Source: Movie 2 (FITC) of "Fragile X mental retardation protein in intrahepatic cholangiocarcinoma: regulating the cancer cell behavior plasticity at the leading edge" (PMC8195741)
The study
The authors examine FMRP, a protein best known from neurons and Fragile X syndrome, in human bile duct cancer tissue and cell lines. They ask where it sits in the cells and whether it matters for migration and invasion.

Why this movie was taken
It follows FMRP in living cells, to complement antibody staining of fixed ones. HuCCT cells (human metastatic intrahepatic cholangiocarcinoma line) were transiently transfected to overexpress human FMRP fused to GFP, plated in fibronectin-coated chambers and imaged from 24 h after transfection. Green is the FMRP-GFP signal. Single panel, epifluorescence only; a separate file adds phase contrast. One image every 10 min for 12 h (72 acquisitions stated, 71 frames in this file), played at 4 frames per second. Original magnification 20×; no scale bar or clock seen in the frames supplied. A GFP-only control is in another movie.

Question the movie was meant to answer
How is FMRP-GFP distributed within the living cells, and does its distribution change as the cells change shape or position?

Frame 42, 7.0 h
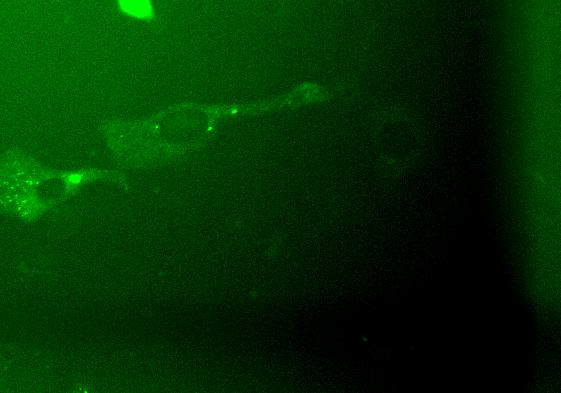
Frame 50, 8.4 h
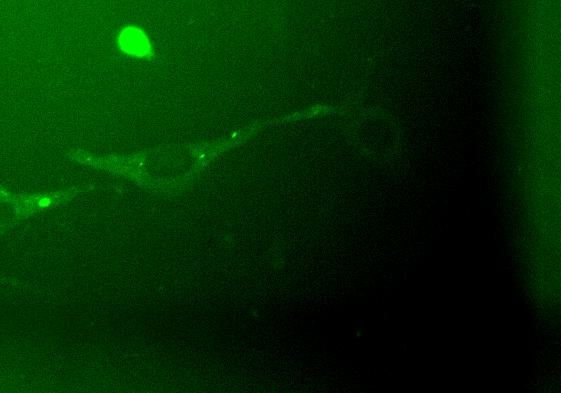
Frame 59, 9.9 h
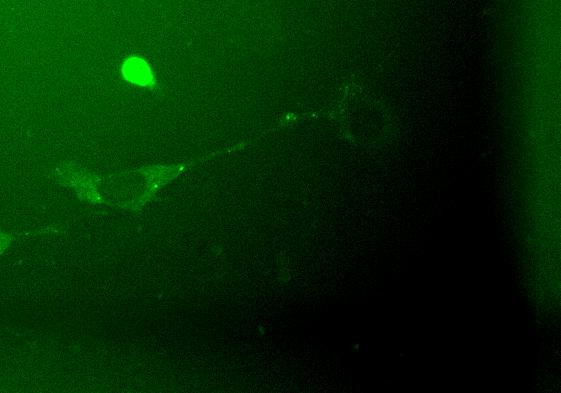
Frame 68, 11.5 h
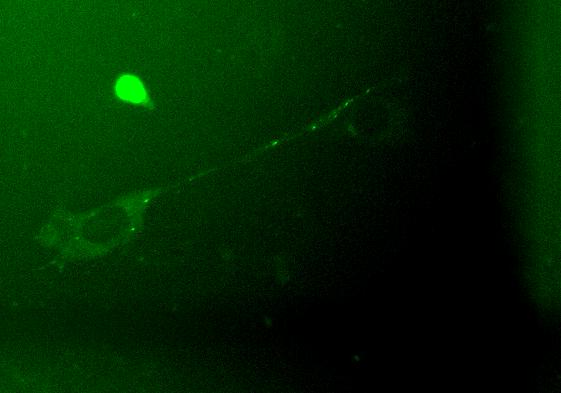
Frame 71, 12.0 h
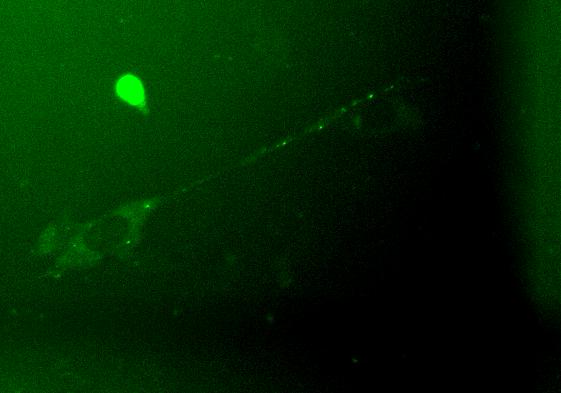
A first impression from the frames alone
Discrete FMRP-GFP puncta become a feature of the strand while the cell body stays mostly diffuse. Seen: from about 8.9 h the strand and its far end carry rows of separate puncta, whereas the cell body holds mainly smooth signal plus a few compact bodies. In the compact cell the puncta instead fill the advancing front. Known: in neurons FMRP granules travel into dendrites on microtubules. Inference: the thin process may recruit or retain mRNP granules as a neurite does, so the cue could be process geometry or microtubules rather than leading-edge identity. Thin cytoplasm also improves punctum contrast in epifluorescence and could produce the same look.

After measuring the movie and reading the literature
Beaded FMRP in a stretched cancer-cell process
In one bile-duct cancer cell drawn out into a long thread, clumps of the RNA-binding protein FMRP become obvious along the thread, largely because the smooth signal around them thins out; the cell body looks smooth by eye but has about as many clumps per length.

The tests that would settle cause cannot be run on these files: there is no volume or microtubule marker, no fast imaging, no RNA stain and no thin GFP-only process. What follows is one strand in one cell, with one partial repeat.

The beads are real. On the strand, peak amplitude relative to the smooth base exceeds that of the body in 11 of 12 frames, rising from 0.17 to 1.3-1.8 while the base falls from 32 to about 12; parallel background lines give no peaks. The absolute rise is less secure. In 1D it goes unevenly from about 5 to 17-22, but in 2D only from about 10 to 11-17, so narrowing of the strand may account for part of it.

The smooth body is not confirmed. Strand peaks are more frequent per length in only 5 of 12 frames. The body is also more granular than GFP-only cells, though background treatment differs between those movies. Puncta of strand brightness added to the body are recovered 84-100% of the time.

The onset is earlier than stated. The broad end lobe already holds 12-20 puncta at frames 14-26. Whether those are the later beads is not shown: the count falls to 4 at frame 29, and of 7 peaks at frame 71 only 2 can be followed back to frame 55 and none to 46. The brightest bead looks by eye like a remnant of the lobe. No outward run from the body is visible in the kymograph, but at 10 min per frame that is weak evidence. Distal beads outnumber proximal ones in 11 of 12 frames, with 2-8 still proximal.

I favour retained granules being spread out and exposed by a thinning smooth pool, at about 45%. Transport, coalescence and imaging effects all remain open. In Movie 1, one trailing tail beads and an earlier narrow bridge is nearly smooth, hinting that thinness is not enough and that a leading edge is not required; matched thresholds were not used.

The source paper already contains the core. Fig. 3 shows endogenous FMRP beads on thin threads, Supp. Fig. 1c plots distal enrichment, the text cites these movies for granules in protrusions, and it makes the dendrite comparison. The nearest outside work is RNA clustering in retracting tails (PMC6639073). What is left as new is a time course and a punctum-to-base ratio from a single cell.

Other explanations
(1) Microtubule transport and capture (first reader). For: known for FMRP in axons (PMC10625159); 5 of 7 late peaks have no traced origin; proximal half holds 2-8 detections. Against: no outward trace seen by eye in the kymograph, but 10-min sampling cannot exclude it. About 20%.
(2) Coalescence, as RNA clusters do in retracting tails (PMC6639073). For: late amplitude is higher in 1D; Movie 1's beaded process is a tail. Against: 2D amplitude rises little; the Movie 2 tip still advances (335 to 392 px). About 12%.
(3) Imaging effect alone: thin cytoplasm, focus, narrowing within a fixed line width. For: falling base and background, the 1D/2D mismatch. Against: strand/body ratio difference in 11 of 12 frames, 0 peaks on background lines. About 18% as sole cause; a likely contributor in any case.
(4) Autofluorescence or the neighbour cell under the tip. Most beads lie off that cell. Below 5%.
(5) Overexpression aggregates instead of mRNPs: untested here, and compatible with 1-3; the paper's antibody staining of endogenous FMRP also shows beaded threads (Fig. 3).

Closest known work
PMC8195741 (source; opened, passages and figures): nearest. Same puncta in threads and distal enrichment; only the time course and the punctum-to-base measure in one cell are left as new.
PMC6639073 (opened, passages): nearest outside paper. RNAs form silent clusters in retracting tails of MDA-MB-231 cells; FMRP is named as a possible regulator. RNA, not FMRP, was followed.
PMC8594469 (opened, passages): KIF1C carries mRNAs to protrusions and supports clusters; not FMRP.
PMC10625159 (opened, passages): EGFP-FMRP in sensory axons, 56% moving; neurons.
PMC8110961 (opened, passages): FMRP with STAT3 mRNA in liver cancer protrusions; no strand beading in the passages read.
PMC5638855 (opened, passages): protrusion RNAs anchored at detyrosinated microtubules.
De Diego Otero 2002 (granules in PC12 neurites): seen only as a reference in a check, not opened.

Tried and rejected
2D density as main comparison (a ridge raises DoG, mask area arbitrary), replaced by 1D lines. Total strand signal as recruitment test (16,000 to 26,000): path lengthens, misses the wide lobe and overlaps a faint neighbour. 1D troughs as noise null: DoG sidelobes. Speeds: linking failed for most puncta. Earlier claims withdrawn on re-reading my results: that all kymograph traces are continuous, that the proximal half is sparse, that amplitude rises cleanly threefold, and that the body lacks bright puncta (injection shows only that the detector would find them).

